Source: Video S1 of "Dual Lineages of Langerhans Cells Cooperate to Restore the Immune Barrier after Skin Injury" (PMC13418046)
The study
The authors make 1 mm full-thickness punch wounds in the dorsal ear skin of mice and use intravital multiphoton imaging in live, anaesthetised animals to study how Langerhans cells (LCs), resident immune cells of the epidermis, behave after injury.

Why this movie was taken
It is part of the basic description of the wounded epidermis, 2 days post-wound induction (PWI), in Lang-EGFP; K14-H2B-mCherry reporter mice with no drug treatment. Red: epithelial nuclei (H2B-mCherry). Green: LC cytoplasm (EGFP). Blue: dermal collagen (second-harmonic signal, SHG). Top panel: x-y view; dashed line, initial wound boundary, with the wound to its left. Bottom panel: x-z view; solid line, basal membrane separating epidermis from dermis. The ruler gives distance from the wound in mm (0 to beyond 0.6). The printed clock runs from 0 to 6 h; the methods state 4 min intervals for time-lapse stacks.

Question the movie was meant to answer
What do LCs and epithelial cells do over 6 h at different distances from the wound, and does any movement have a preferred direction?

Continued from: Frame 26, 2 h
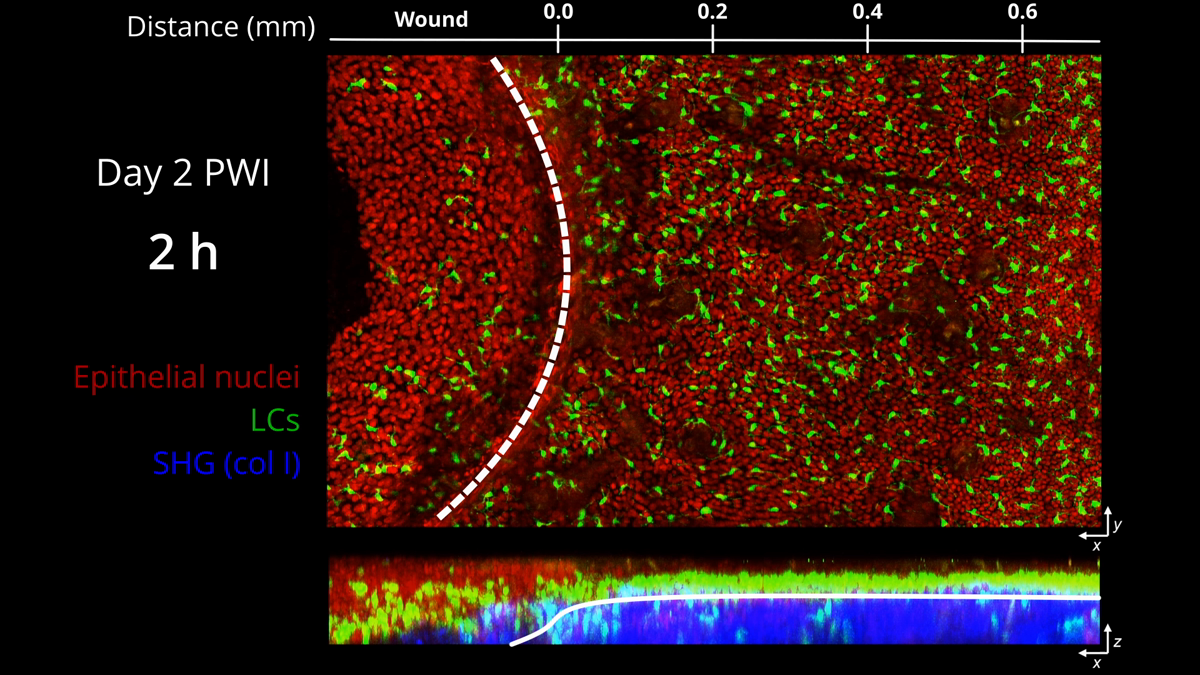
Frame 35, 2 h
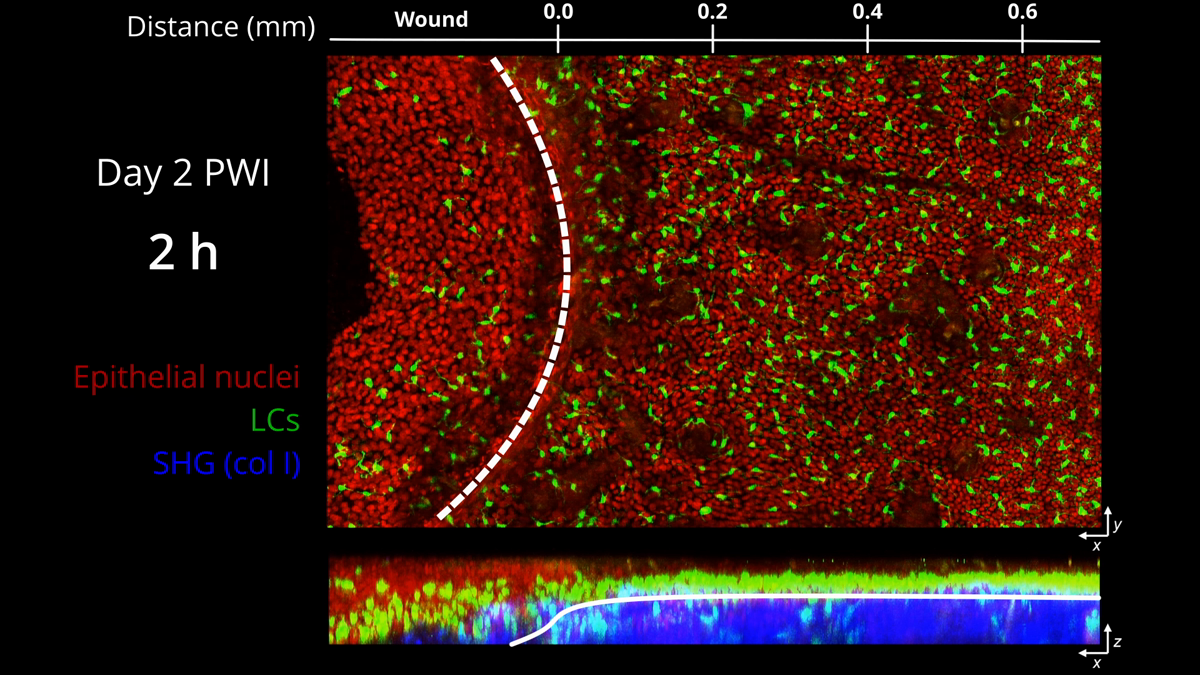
LCs in the new epithelium rearrange gradually over these 45 min while the keratinocyte sheet around them keeps advancing. Nuclei there move a median of 2.6 µm, nine in ten toward the gap, and LCs about 2.3 µm, four in five in that direction. Many LCs also shift sideways or overtake their neighbours: the median net shift is more than 4 µm and a tenth move about 10 µm. The short row near the lower part of the new epithelium loosens into a more branched group as its cells put out new processes, and a neighbour below it pulls in its dendrites to a compact rod, then stretches into a spindle with long thin processes.

These changes build up over several scans and persist through the last ones, so real remodelling and cell-body movement are more likely than a focus jump, although LCs here are spread through a thick epithelium and can cross the viewed depth. Preserved local groups are therefore only a short-term feature on the wound side. Beyond 0.2 mm, LCs keep their bodies and spacing, and keratinocytes within 0.2 mm of the boundary follow the sheet by about 1 µm. The border of the gap has not clearly advanced.

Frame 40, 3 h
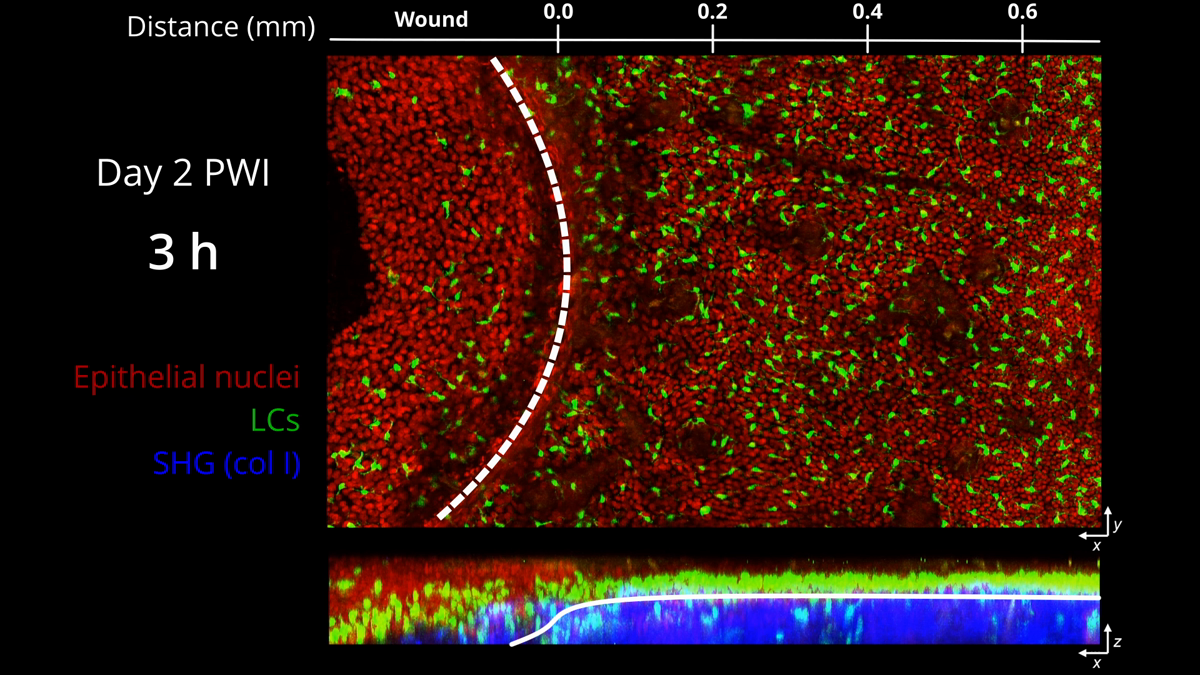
LCs in the new epithelium continue to move with the sheet, but their own shape changes differ from place to place. Over about 25 min, nuclei advance about 1.4 µm, nine in ten toward the gap, and LCs about 2 µm, four in five in that direction. Those between the gap and the middle of the initial boundary, including two separate branched cells and an elongated one, show only small outline changes and stay beside the same H2B-mCherry nuclei, so they appear simply to be carried. Lower in the new epithelium, the loosened, branched group does not return to its earlier row. It keeps changing and ends up looking more open.

This persistence supports real local rearrangement. LCs there are probably remodelling dendrites and moving between loosely packed keratinocytes, although cells moving in or out of the viewed depth could contribute.

Keratinocytes up to 0.2 mm outside the boundary also move inward, by about 1 µm, while distant LCs remain a stable, spaced network above the basement membrane. The inward direction is therefore shared by keratinocytes and LCs near the wound, with patchy LC mobility on top, and there is no recruitment from afar. The border of the gap has not clearly advanced.

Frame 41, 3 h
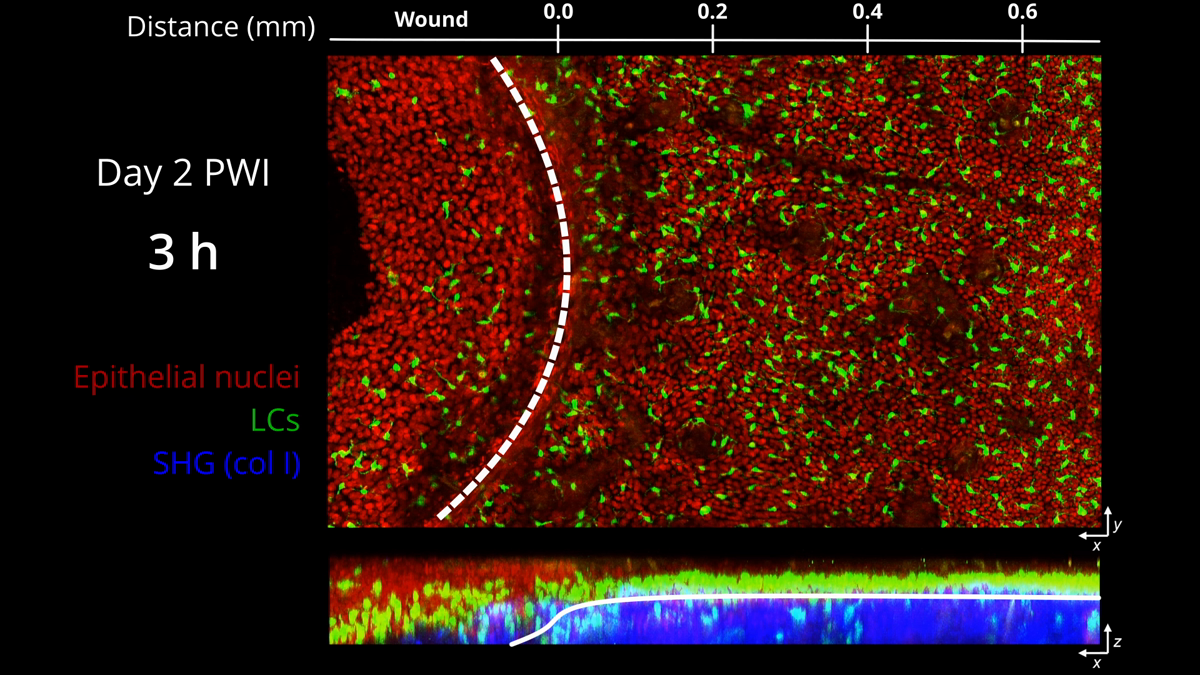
LCs in the new epithelium move their processes more than their cell bodies over this 5 min step. The separate branched and elongated cells between the uncovered gap and the initial boundary can be matched one to one, and most bodies stay beside their neighbouring H2B-mCherry nuclei. Lower down, the opened group does not revert to its earlier row. One LC there has a thin process, roughly 30 µm long, whose shape and apparent length change slightly while its body shifts by about 5 µm at most. Probably it is probing between keratinocytes, though a small focus change could look the same.

The sheet makes no measurable advance in so short a time, and the tiny shift that does occur affects distant cells too, so it is residual ear motion. Over the whole recording so far, however, nuclei in the new epithelium have moved about 9 µm toward the gap, almost without exception, and LCs a median of about 10 µm, six in seven of them inward. LCs have also moved further in total than nuclei, so shape changes and crawling add to carriage. The distant LC network and its layering are unchanged.

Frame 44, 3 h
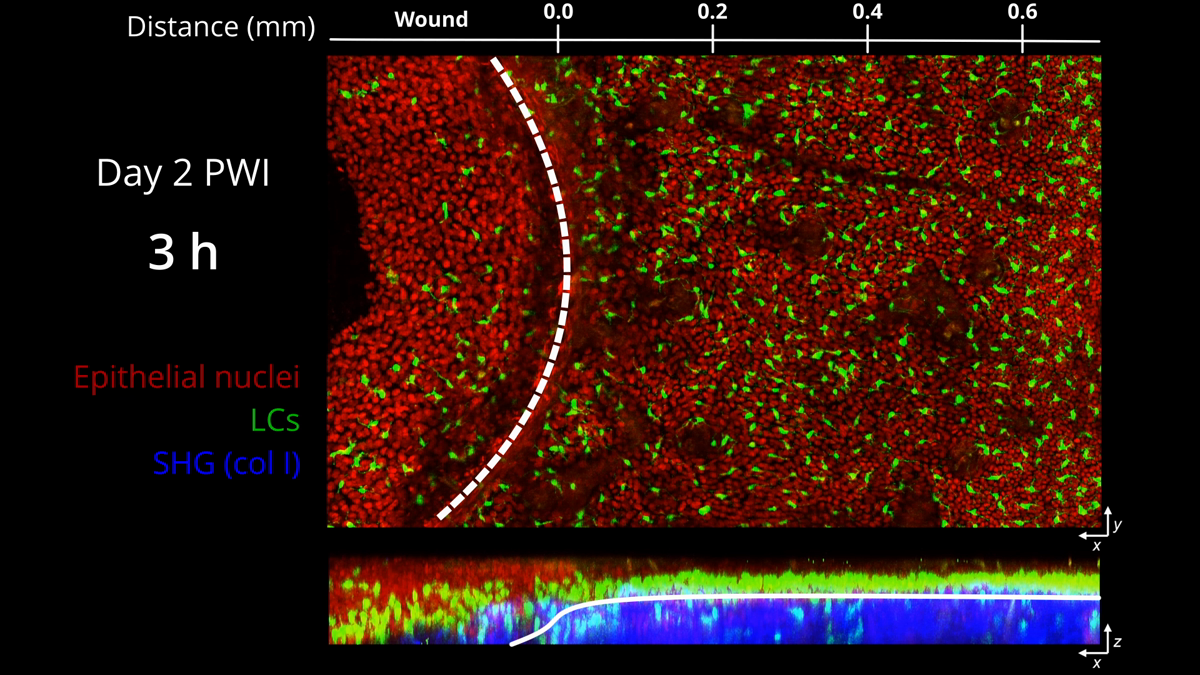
The wounded epidermis keeps flowing inward while its LCs make only small adjustments. Over roughly a quarter of an hour, nuclei in the new epithelium advance about 1.3 µm and LCs by the same amount, about nine in ten of both toward the gap. The branched and elongated cells between the gap and the initial boundary slightly alter their processes, but their bodies stay beside the same H2B-mCherry nuclei. In this interval they behave as passengers of the sheet. The opened group lower down keeps its new arrangement. Probably these LCs are still probing between keratinocytes, although outline changes this small could also come from focus.

LCs just outside the boundary remain clustered and shift inward by less than a micrometre. The distant network keeps its spacing, and wound-side LCs still occupy a broad range of depths. The visible border of the gap does not advance, although nuclei within about 50 µm of it creep toward it. That stillness therefore hides the movement of the cells behind it.

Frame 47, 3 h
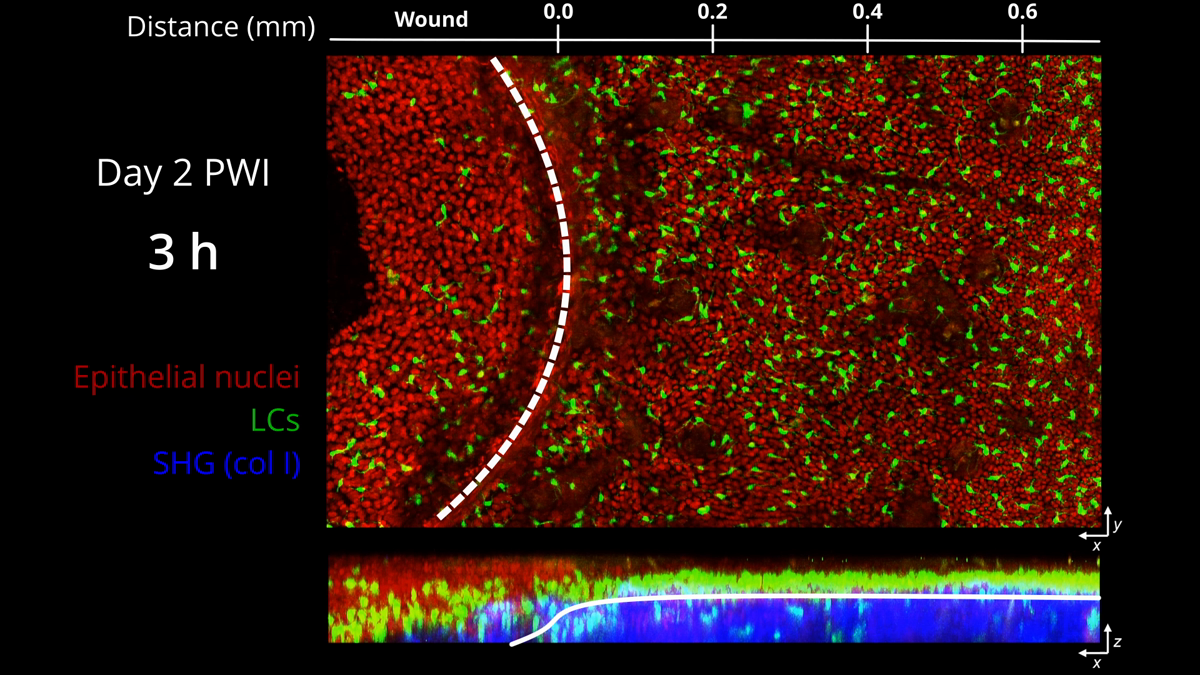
The wounded epidermis keeps advancing steadily over about 15 min, and some LCs reshape within it. Nuclei in the new epithelium move about 1.2 µm, nine in ten toward the gap, and LCs about 1.1 µm, nearly three quarters in that direction. In one early step, about one in seven wound-side LCs shifts by more than 4 µm, and LC outlines change far more than those of nuclei or distant LCs at the same moment. Dendrite and cell-body remodelling is therefore likely, although LCs spread in depth would also respond most to a focus change. The opened group lower down keeps its overall spacing, with individual processes redrawn.

Just outside the initial boundary, the dense LC cluster does not disperse, and shifts inward by less than a micrometre. The distant network holds, and the LC band and collagen shift together very slightly in depth, which is ear motion rather than LCs leaving.

Nuclei nearest the gap move about half as far as those behind them and the border stays fixed. The visible layer must therefore crowd, thicken or slide under the edge rather than simply close the gap.

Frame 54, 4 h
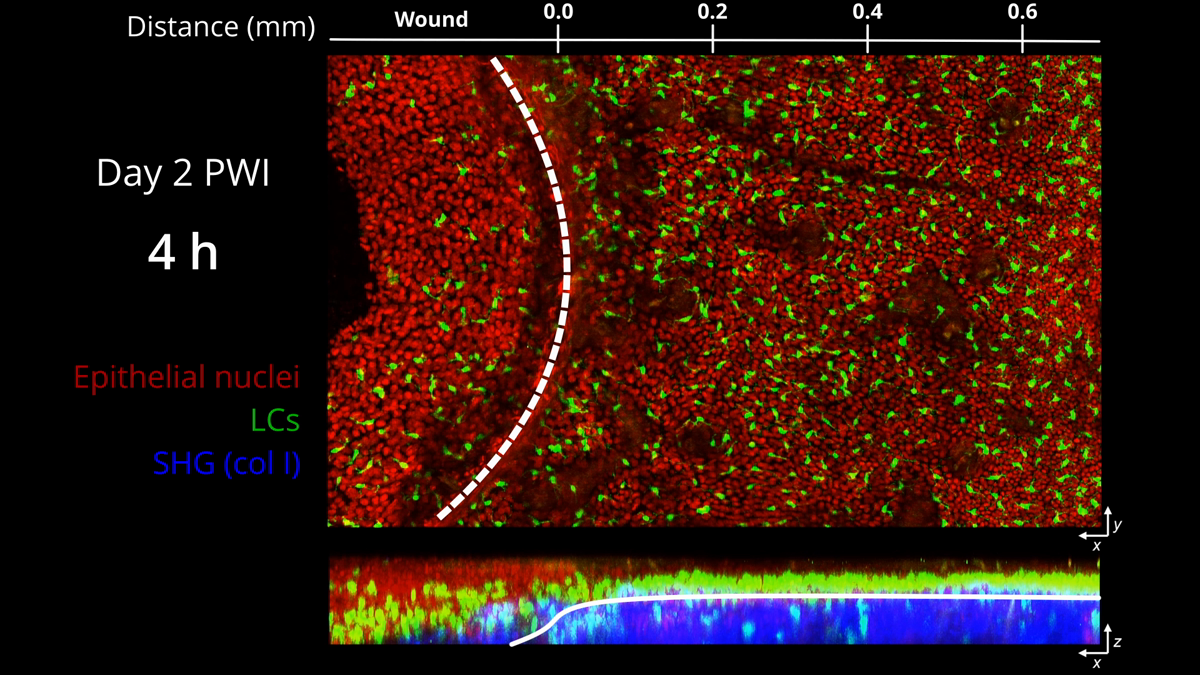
LCs in the new epithelium now clearly move more than the keratinocytes around them. Over about 35 min, nuclei advance about 1.7 µm, nearly nine in ten toward the gap, while LCs advance about 3 µm, four in five in that direction, with a median net shift of 4 µm and a tenth moving 8 µm or more. Several between the gap and the lower half of the initial boundary lengthen, shorten or bend their processes over successive scans, which favours dendrite remodelling and repositioning between loosely packed keratinocytes, although some cells may be crossing the viewed depth.

Neighbour relations support this. Between about 2 and 4 h, LCs in the new epithelium shifted a median of 10 µm relative to nearby nuclei, compared with 3 µm for nuclei relative to each other. LCs are thus carried by the sheet but not locked to it. Beyond 0.2 mm, LCs move no more than nuclei do and keep their layer above the basement membrane, so the extra mobility belongs to the wound side. The cluster just outside the boundary drifts inward only slightly, and the border of the gap stays in place.

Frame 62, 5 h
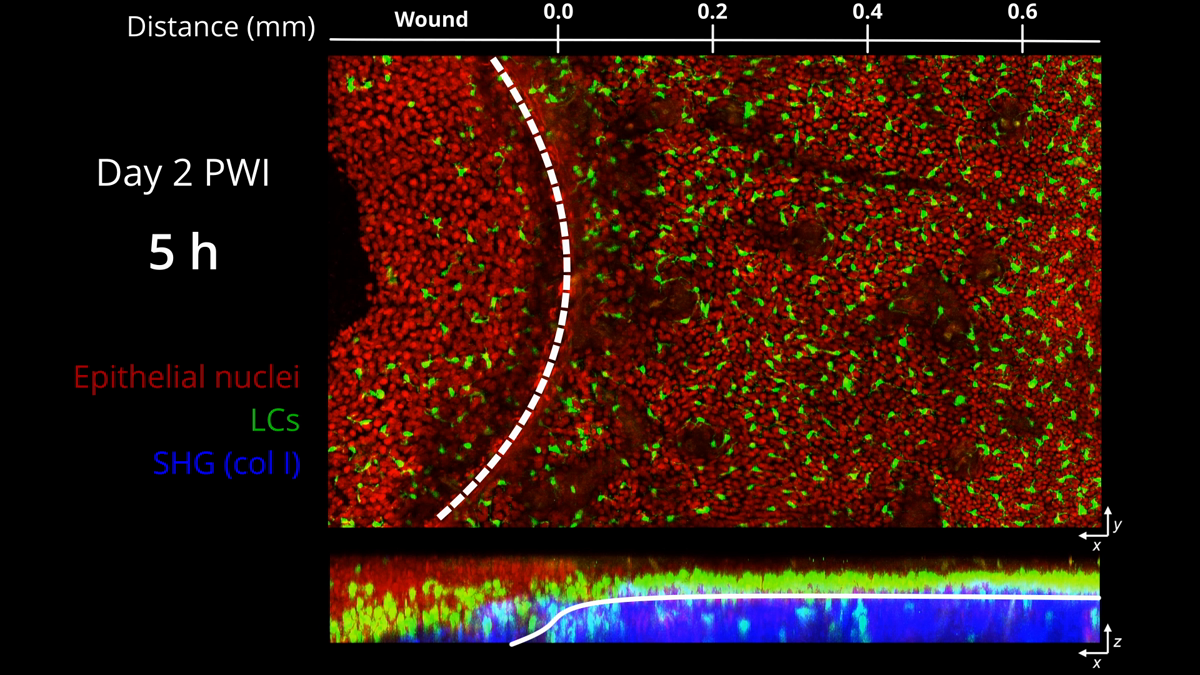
The keratinocyte sheet and its LCs keep moving into the wound, and LCs go on remodelling within it. Over about 40 min, nuclei in the new epithelium advance a median of 2.8 µm, more than nine in ten toward the gap, and LCs about 3 µm, five in six in that direction. Between the gap and the lower half of the initial boundary, one LC stretches into a bright, elongated form and keeps it over the last few scans, while neighbours change their processes or shift by several micrometres. That persistence favours real dendrite or cell-body remodelling over flicker, although tilting in depth could contribute. A tailed LC lower down keeps its form, so activity varies between neighbours.

LCs within 0.1 mm outside the boundary take part too: about four in five shift inward, by a median of 1.8 µm. The distant network keeps its spacing and layer; the slight shift of the whole depth view is ear motion.

At roughly 3–4 µm per hour, the sheet moves at about the pace of basal keratinocytes near scratch wounds (PMC7723264). The border of the gap still shows no advance, so it does not report this migration.

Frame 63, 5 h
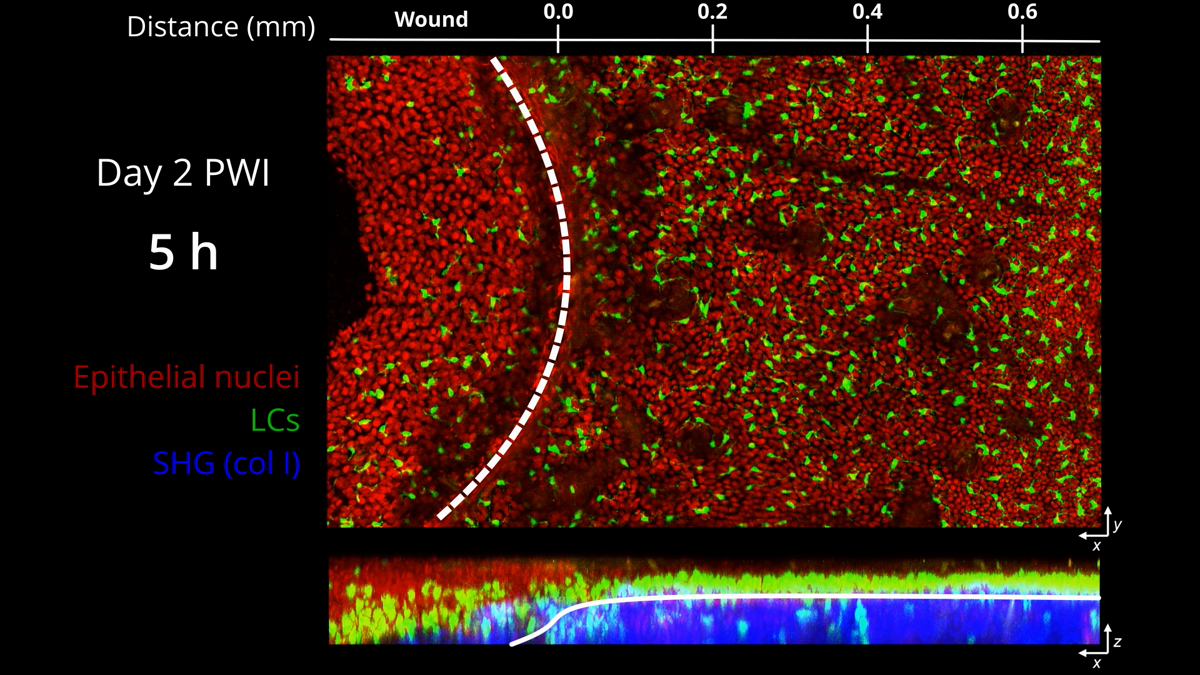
The wounded epidermis shows no net rearrangement over this 5 min step, so wound-side LC activity does not speed up. In the new epithelium, the stretched LC and the loose row beside it stay among the same H2B-mCherry nuclei. The LCs nearest the uncovered gap can also be matched one to one. Their processes differ only slightly, within what focus could explain.

The stretched cell's persistence further supports a real shape change, perhaps an LC squeezed or extended between keratinocytes. The cluster outside the boundary and the distant network are unchanged, and a very slight shift of the whole depth view is residual ear motion.

Keratinocyte nuclei shift by no more than that residual motion, as expected of a sheet moving about 3 µm per hour. The step is too short to add to, or weaken, the inward flow seen over longer intervals.

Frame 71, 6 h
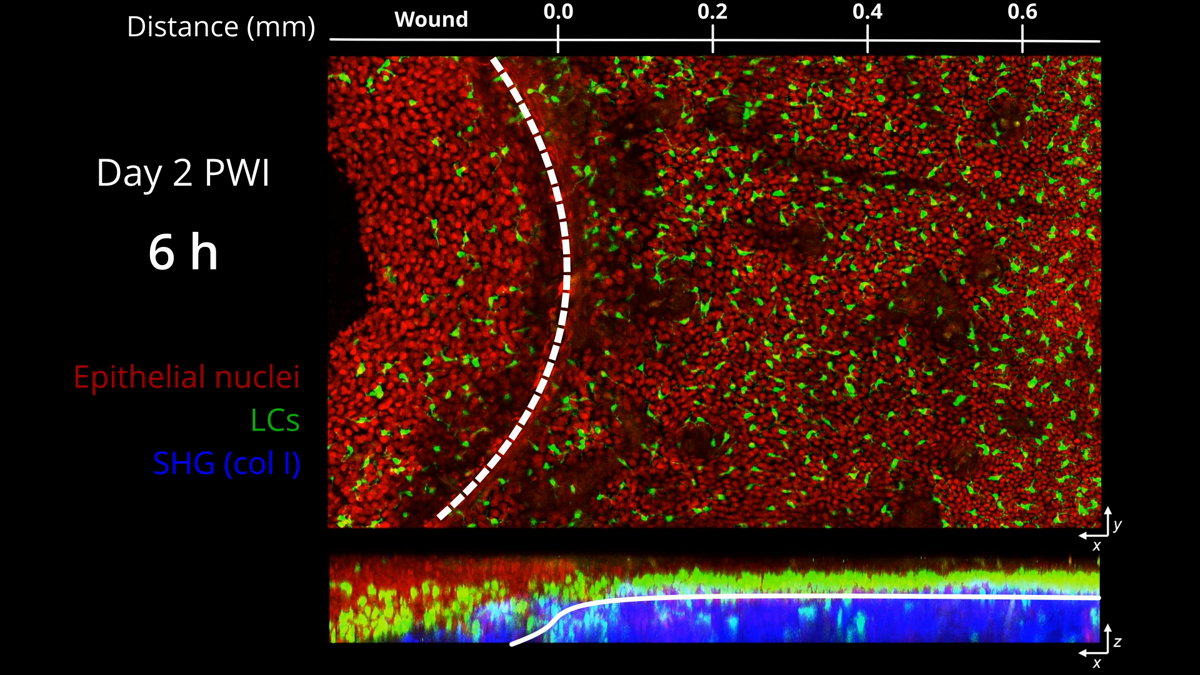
LCs in the new epithelium end the recording still reshaping and still moving inward with the keratinocyte sheet. Over about 40 min, nuclei there advance about 2.3 µm, more than nine in ten toward the gap, and LCs about 2.8 µm, nearly four in five in that direction. The loose row between the gap and the lower initial boundary changes gradually: some processes bend or lengthen, and the bright stretched LC first sends out an arm, then becomes branched and loses its distinct form. Its shape was therefore transient, not a lasting squeeze. LCs within 0.1 mm outside the boundary also shift inward, by about 1.5 µm.

Over the full 6 h, nuclei followed throughout in the new epithelium have moved a median of about 18 µm, 99% of them inward. LCs there have moved a similar distance toward the gap, six in seven of them inward, but with a wider spread and individual shifts of up to about 60 µm. Keratinocytes within 0.2 mm of the boundary have moved about 6 µm, and cells beyond 0.5 mm hardly at all. The distant LC network keeps its spacing and its layer above the basement membrane. Slow carriage with the sheet, plus patchy LC crawling, explains this better than recruitment from afar. The visible border of the gap has stayed in place.

